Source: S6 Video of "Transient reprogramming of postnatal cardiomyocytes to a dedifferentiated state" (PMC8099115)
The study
The authors isolate ventricular cardiomyocytes from 2-day-old Sprague-Dawley rats, deliver the reprogramming factors Oct3/4, Sox2, Klf4 and c-Myc (OSKM) with a non-integrating adenovirus, and test how the cells respond over about three weeks in culture.

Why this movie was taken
It is the day 20 recording of a culture given the OSKM vector (Ad-CMV-MKOS; 5 virus units per cell unless otherwise noted). Companion movies show cultures given an empty control vector (Ad-CMV-Null) and earlier days. It is a single panel with black side borders, unlabelled transmitted light (it looks like phase contrast), with no fluorescent marker; colours in the image do not report any molecule. The paper gives an Olympus IX83 inverted microscope and 20x objective for its videos. Rat cells and standard cardiomyocyte medium are inferred from the text, not stated in the caption. Frame interval, playback speed and scale are not given.

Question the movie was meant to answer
What do the cells look like 20 days after receiving the vector, and is there any contractile activity in the culture, and if so where and how regular?

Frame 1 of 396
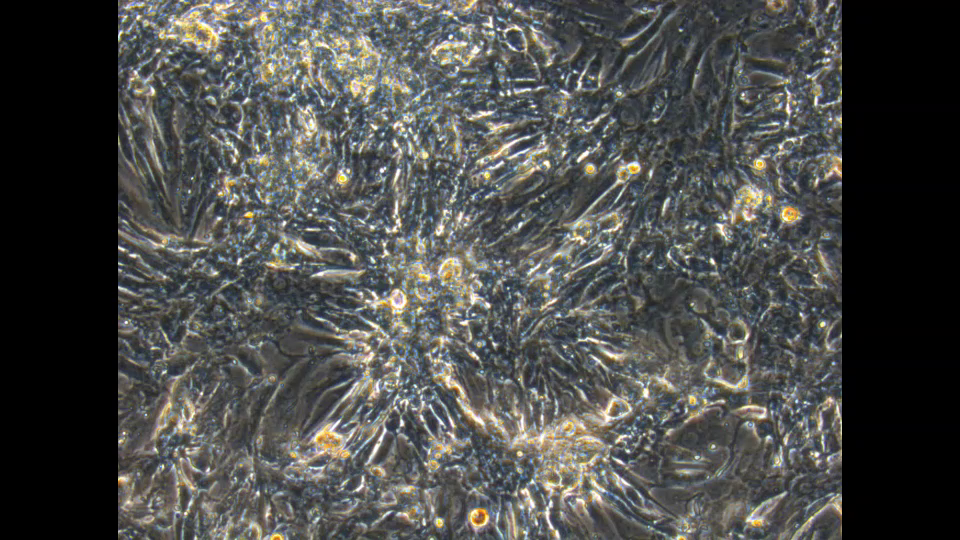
Ventricular cardiomyocytes from two-day-old rats normally beat in culture: an action potential lets calcium in, the sarcoplasmic reticulum releases more, sarcomeres shorten, and gap junctions pass the excitation to neighbours. At this age the cells are leaving the cell cycle, and the non-muscle cells that come with such isolations, mainly fibroblasts, usually spread between them. Here OSKM was delivered by a non-integrating adenovirus, whose expression should fade if cells divide and dilute it. The test is whether, at day 20, cells exposed to these factors still have working excitation and contraction, since reprogramming in other cell types silences the lineage programme.

The culture is alive, crowded and mixed. Elongated cells pack into aligned bundles that converge like spokes on several thick, multilayered clusters, an arrangement suggesting that the cells pull on one another and on their matrix, though growth outward from the clusters could look similar. Broad, thin, flat cells fill the gaps, probably fibroblast-like or dedifferentiated cells, and scattered rounded, refractile cells are probably detaching or dying, although a few could be dividing. Without a marker, shape cannot separate persisting myocytes from fibroblasts or reprogrammed cells, and a single frame cannot show beating; rhythmic shortening in later frames would be the functional evidence for muscle.

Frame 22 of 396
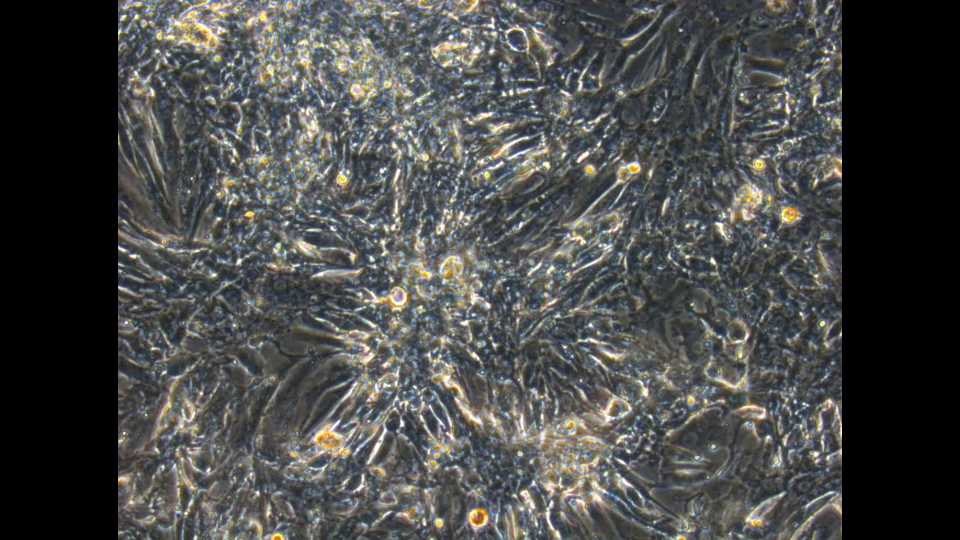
The culture appears to be relaxing from a contraction already under way when recording began. For the first six frames the clusters hold still. From about frame 7 the upper and central clusters then ease toward each other: a cell embedded in the upper cluster moves back by about a quarter of the width of the round cell on the central cluster, and that round cell moves the opposite way by about a seventh of its own width, becoming rounder. The lower cluster and smaller foci loosen outward over the same frames, while flat cells and distant rounded cells move much less. The motion slows, is nearly over by frame 16 and has almost stopped by frame 22.

A brief hold, then a quick, slowing release in several separate clusters at once, is what coupled cardiomyocytes should show as calcium is pumped back into the sarcoplasmic reticulum, sarcomeres lengthen and the stretched tissue between clusters recoils. Slow fibroblast traction would not release this fast or this synchronously. The onset was not recorded, so this is only probable; an abrupt pull in the reverse direction, followed by the same release, would confirm it.

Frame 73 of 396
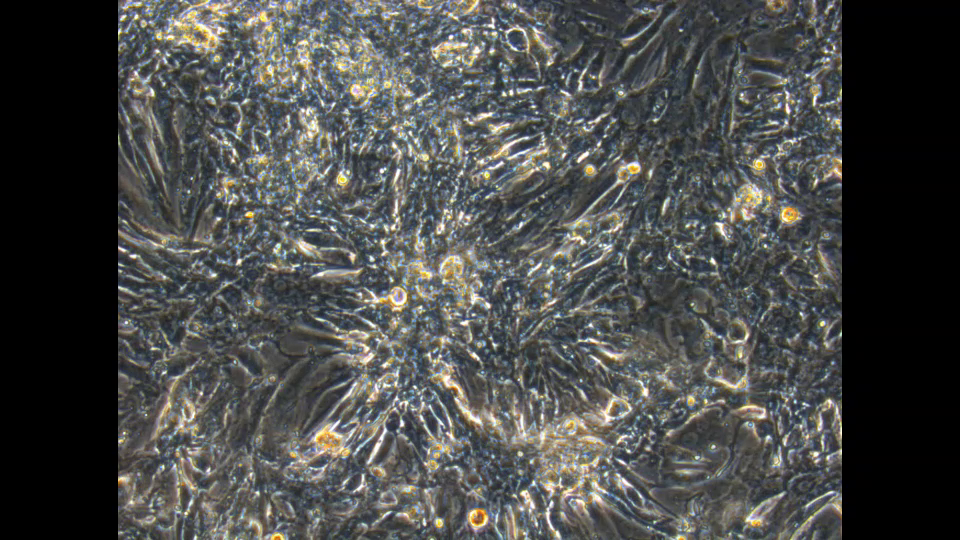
The culture rests, with no contraction over this interval. The upper, central and lower clusters, the ridge of tissue joining the last two and the bundles radiating outward keep the positions they reached by frame 22, and the flat cells around them stay still. A very slow further settling of the thick tissue, far smaller than the earlier movement, could be viscous creep after release or the recording settling.

That the clusters stay loosened supports reading the opening movement as relaxation to a resting length, because slow traction or migration would be expected to continue. The quiet could mean a long pause between spontaneous excitations. Stillness alone cannot show that OSKM removed the contractile machinery, because intact myocytes also rest when nothing triggers them, and with no onset yet seen neither repetition nor rhythm can be judged.

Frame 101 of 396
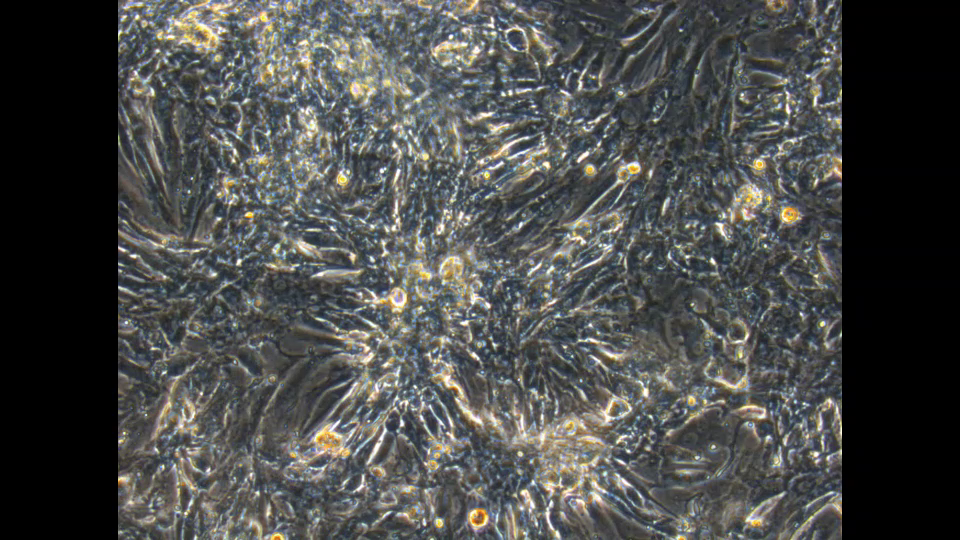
After a long rest the clusters begin an abrupt contraction at the very end of this interval. They hold still through frame 99. At frame 100 the embedded cell in the upper cluster shifts away from the central cluster, the round cell on the central cluster starts to move the opposite way, and the lower cluster and smaller foci begin to draw in. The blur over the thick tissue comes with this movement, though part of it is video coding. Flat cells and distant rounded cells move much less, so neither the dish nor the focus has shifted as a whole.

Rest followed by a sudden pull fits an action potential triggering calcium release and sarcomere shortening in surviving cardiomyocytes, and it runs opposite to the release at the opening, which makes that release a relaxation. Several separate clusters start together, so excitation seems to have spread among them within the time between images. Some moving cells are certainly being dragged. Recovery is not yet visible, and an unseen first onset leaves the rhythm unknown.

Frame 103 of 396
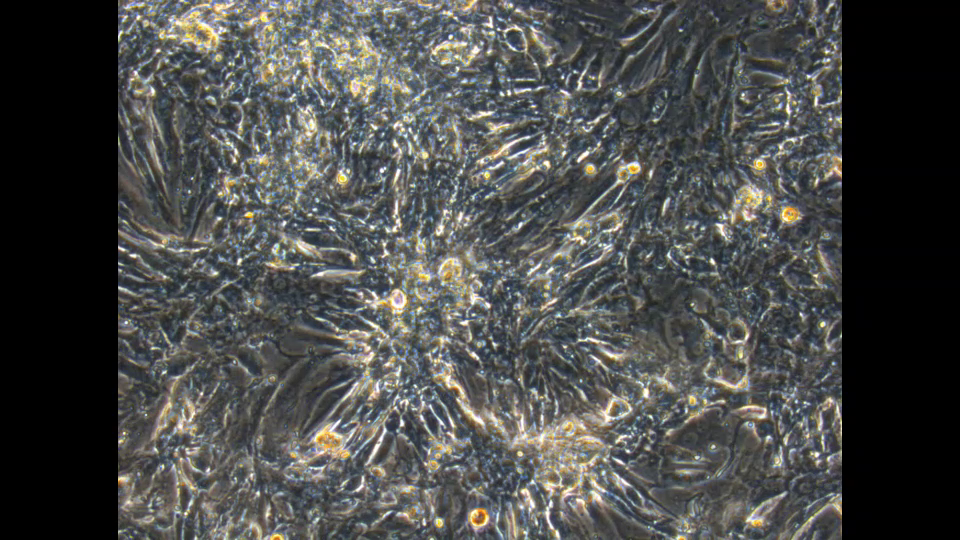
The contraction deepens to nearly its full extent within these two frames. The embedded cell in the upper cluster is carried farther from the central cluster, its total shift reaching about a quarter of the width of the round cell on the central cluster. That round cell is displaced the opposite way and narrowed. The lower cluster and smaller foci draw in at the same time, and the tissue between the upper and central clusters lengthens. The cells look sharp again because this image is better resolved, not because they have returned to rest.

Myocytes concentrated in the clusters are probably shortening as released calcium activates their sarcomeres, each cluster gathering its surroundings inward and stretching the less contractile tissue between. The speed, with most of the shortening complete a few frames after onset, is muscle-like and far too fast for fibroblast traction. The joint movement of separate clusters suggests they are electrically coupled, although a single image step cannot show which one led. Whether the active cells ever expressed OSKM is not reported.

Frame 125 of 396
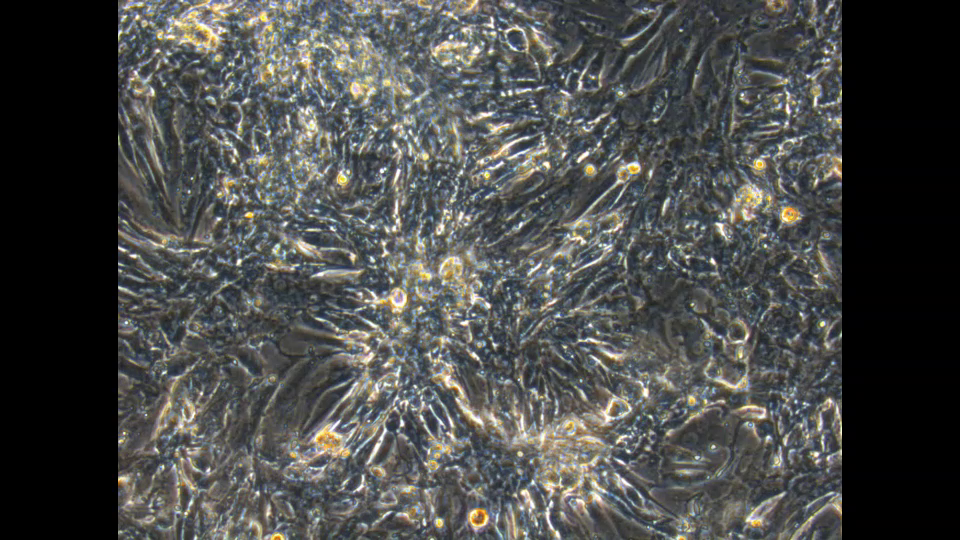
The clusters complete one full beat and begin another. They stay contracted to about frame 111, the embedded cell in the upper cluster held away from the central cluster. They then ease back: the two clusters approach, the round cell on the central cluster regains its outline, the lower cluster loosens, and by about frame 121 all are close to rest. At frame 124 the same cells start moving apart again in the same directions, while flat cells and distant rounded cells move little.

This is the first contraction here with onset, hold and recovery all visible. A fast pull and a slower return fit calcium release and sarcomere shortening, then calcium reuptake, sarcomere lengthening and elastic recoil. Repetition in the same places makes surviving, coupled cardiomyocytes the likeliest source and slow traction a poor one. The two onsets are about 24 frames apart. The next beat starts just as relaxation finishes, much sooner than the long rest before frame 100, so firing is not steady.

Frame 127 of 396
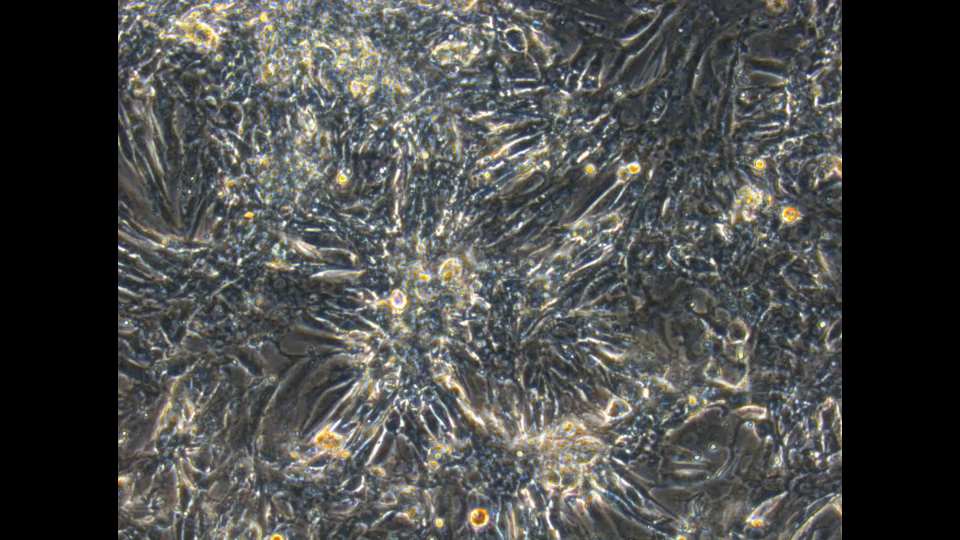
The second beat deepens to nearly full contraction. Within two frames the embedded cell in the upper cluster moves on from a partial shift to as far from the central cluster as it went in the last beat, the round cell on the central cluster moves the opposite way and narrows, and the lower cluster draws in. The tissue between the upper and central clusters is stretched, which is why small rounded cells along it sit a little farther apart. Flat cells and distant rounded cells move far less.

The same pattern, direction and size as before imply that the same contractile groups have been excited again and have released as much calcium-dependent force as the first time, so a beat soon after another is not visibly weakened. Surviving cardiomyocytes with a working sarcoplasmic reticulum would do this. Two beats 24 frames apart, after a long rest, show repetition but not a steady rhythm, and recovery from this one is not yet visible.

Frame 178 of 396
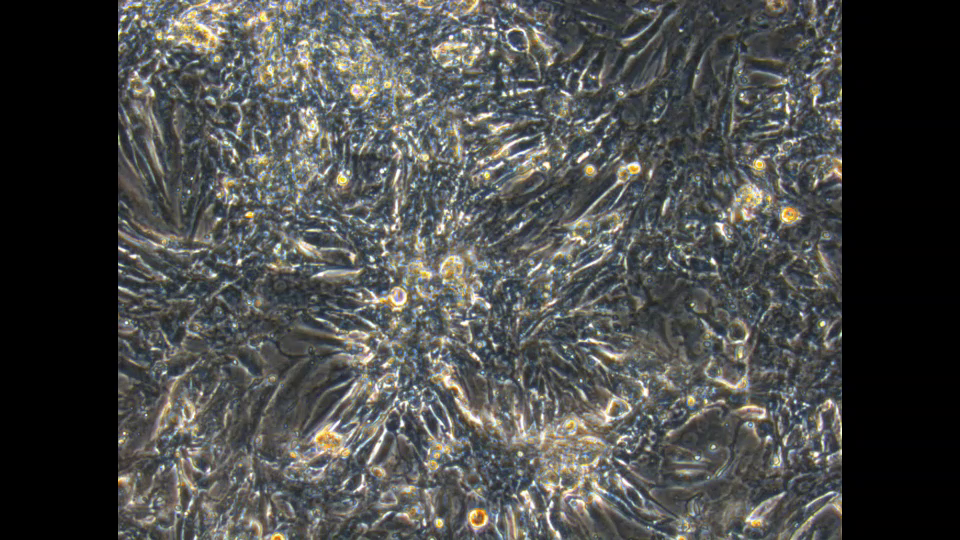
The clusters relax from the second beat and then fall silent. They remain contracted to about frame 132. From frame 133 the embedded cell in the upper cluster and the round cell on the central cluster move back toward each other, the round cell regains its outline and the lower cluster loosens. The return is mostly done by frame 142 and nearly complete by 148, and the tissue stays still through frame 178, with flat cells and distant rounded cells barely moving.

The return again takes longer than the pull, as expected when calcium removal and elastic recoil set its pace. No third beat follows 24 frames after the second onset, although one of similar strength would have been obvious. The run therefore stopped after two beats, as far as these frames show. Its trigger has probably lapsed, since the same tissue contracted fully twice just before; failure of excitation to spread from a source outside the view would look the same.

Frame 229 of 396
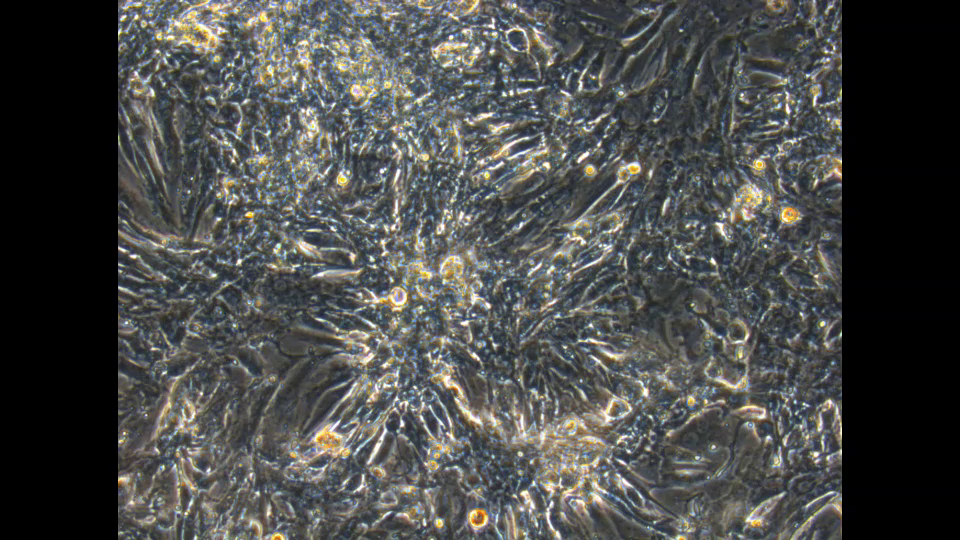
The culture stays at rest, and no contraction occurs in this interval. The upper, central and lower clusters, the rounded cells embedded in them and the elongated cells linking them keep the same positions through frame 229, with only small momentary differences that do not follow the beat's pattern.

The resting spacing reached after the second beat is held for about 80 frames, far longer than either contraction, so it is the tissue's passive length, set by matrix, adhesions and non-muscle cells together with relaxed myocytes. If beats had continued at the 24-frame spacing of the last pair, several would have fallen here. The earlier rest before frame 100 was of similar length, so this looks like intermittent activity and not gradual failure. In other neonatal rat cultures, pauses between bursts of faster beats were also reported on a soft substrate (PMC4452796), so such silence need not mean that OSKM has removed excitability.

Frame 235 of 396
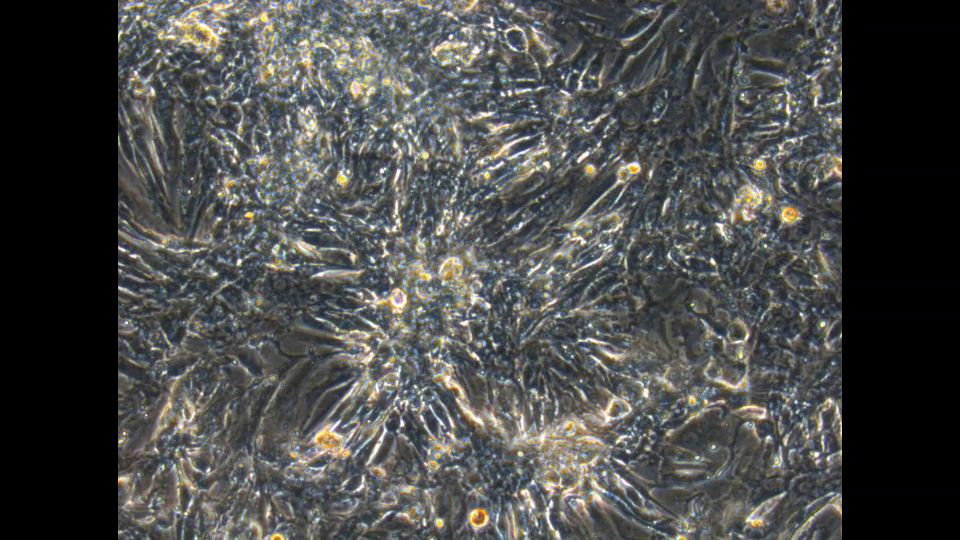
The long quiet ends with another abrupt contraction. The clusters hold still through frame 234; at frame 235 the embedded cell in the upper cluster has already been carried well away from the central cluster, and the round cell on the central cluster has moved the other way and narrowed. The lower cluster and smaller foci draw in during the same step. Flat cells and distant rounded cells move much less.

This is the same pattern as the beats that began at frames 100 and 124, now after a pause of more than 100 frames between onsets. Surviving myocytes have probably fired again and released calcium, shortening toward the centres of their clusters and stretching the tissue between them. The near-simultaneous start in separate clusters points to excitation that spreads quickly through the culture, or reaches the whole view from outside it. The pause evidently did not weaken the contractile machinery. Recovery is not yet visible.

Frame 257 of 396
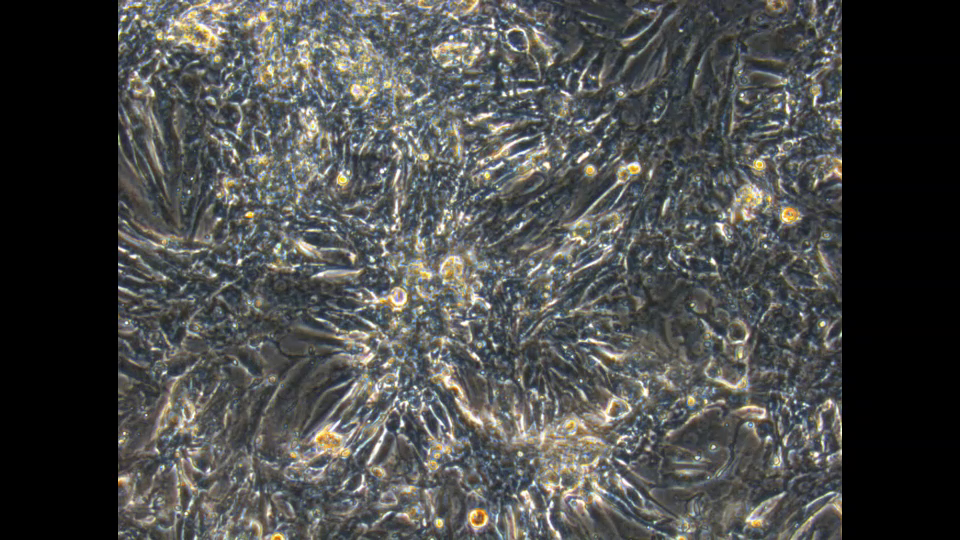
The contraction peaks and the clusters relax, completing a beat. The pull deepens a little further to its maximum at about frames 238 to 243, with the upper and central clusters at their widest separation. From frame 244 they ease back: the embedded cell in the upper cluster returns toward the central cluster, the round cell on the central cluster moves the other way and regains its outline, and the lower cluster loosens. All are close to rest by about frame 253 and stay there through frame 257.

The course matches the earlier beats: an abrupt pull, a brief hold and a slower return, as calcium release and sarcomere shortening give way to reuptake and elastic recoil of the stretched tissue. That a beat after a long pause looks so like one that followed another closely suggests that each contraction, once triggered, runs to completion, and that the variable step is the triggering. This supports surviving cardiomyocytes, though not whether those cells expressed OSKM.

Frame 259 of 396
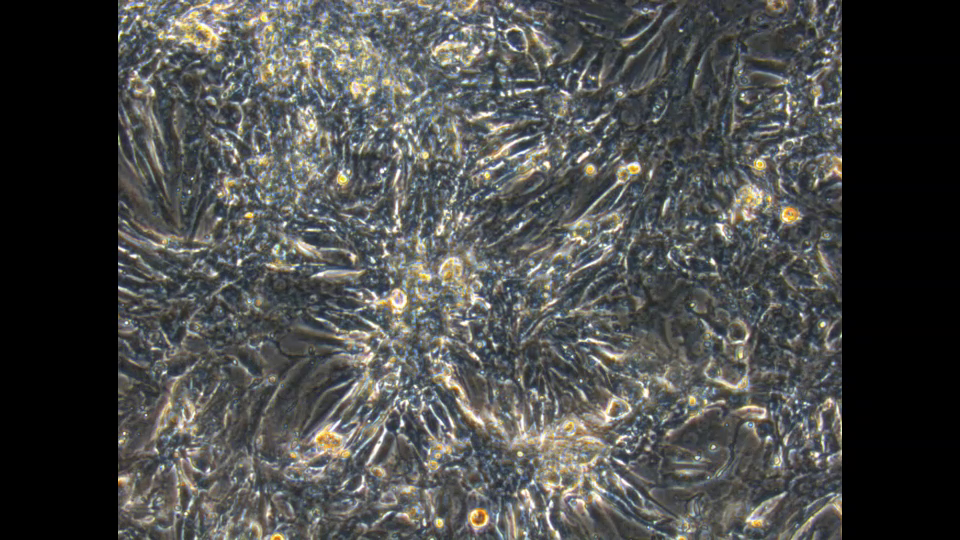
The clusters contract again, just after relaxing from the last beat. At frame 259 the embedded cell in the upper cluster is suddenly carried away from the central cluster and loses its sharp outline. The round cell on the central cluster moves the opposite way and narrows, and its larger neighbour follows it. The lower cluster and smaller foci draw in together with them. The small rounded cell lying between the upper and central clusters and the flat cells move much less.

The same cells move in the same directions as in the previous beats, as expected if the coupled myocytes fire again and shorten toward the centre of each cluster. The onset comes about 24 frames after the last one, the same spacing as between frames 100 and 124. A second pair of beats with the same short interval, after a long pause, suggests that activity comes in short runs and not at random, although two pairs are few. Recovery is not yet visible.

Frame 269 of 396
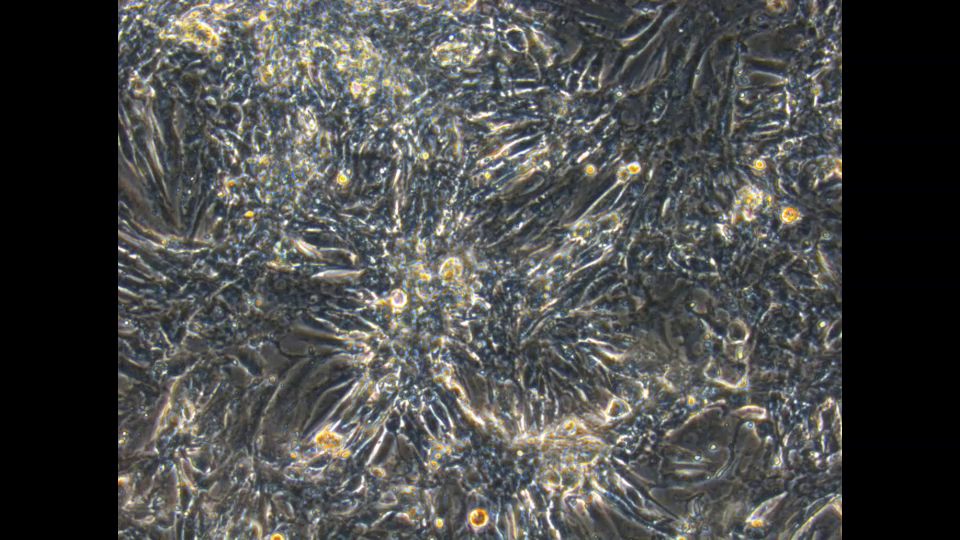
The clusters have reached full contraction and are only starting to relax. The pull deepens to its maximum at about frame 262 and is held to about frame 267. At frames 268 to 269 the embedded cell in the upper cluster and the round cell on the central cluster have moved back toward each other by roughly a third of their displacement, and the round cell is widening again. The lower cluster loosens in step with them. Flat cells and distant rounded cells move much less.

This beat peaks at nearly the same extent as the one before it, so a short interval has not visibly weakened it. The hold would be expected while calcium stays high in the coupled myocytes, and the first return as reuptake lets sarcomeres lengthen and the stretched tissue recoil. The lower cluster gathers toward its own centre, instead of simply being towed toward the central cluster, so it probably contains contracting cells as well. Relaxation is still far from complete.

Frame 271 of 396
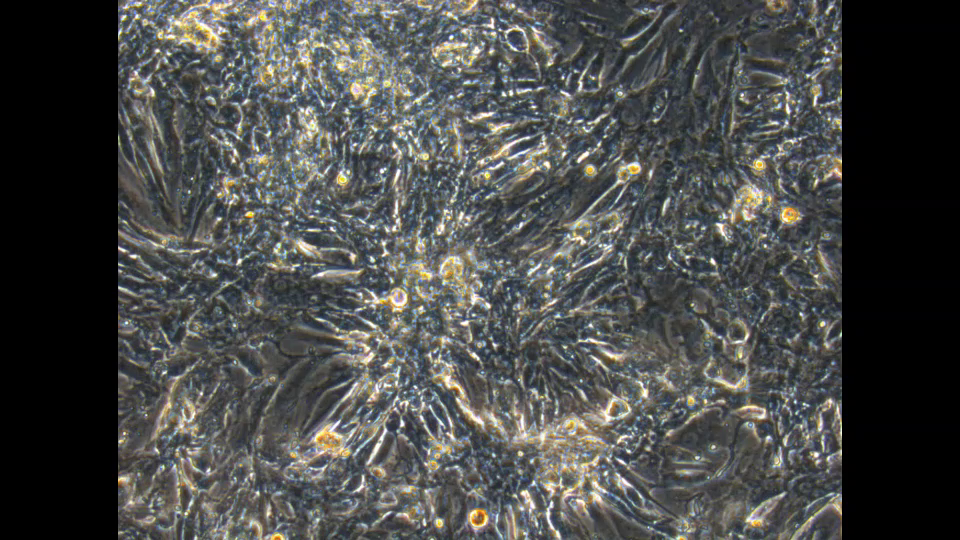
The clusters relax quickly: within these two frames they make the largest step of their return to rest. The embedded cell in the upper cluster moves back toward the central cluster by more than half of its remaining displacement, the round cell on the central cluster moves the other way and becomes rounder, and the lower cluster loosens outward. About a quarter to a third of the contraction remains. The general sharpening, including in cells that take no part in the beat, comes from a refresh of the video and is separate from this movement.

Relaxation at this pace, together in separate clusters, is what falling calcium and recoil of stretched neighbours and matrix would produce. The clusters had shortened together and are now lengthening together, as expected of coupled tissue that shared one excitation. No further beat has begun.

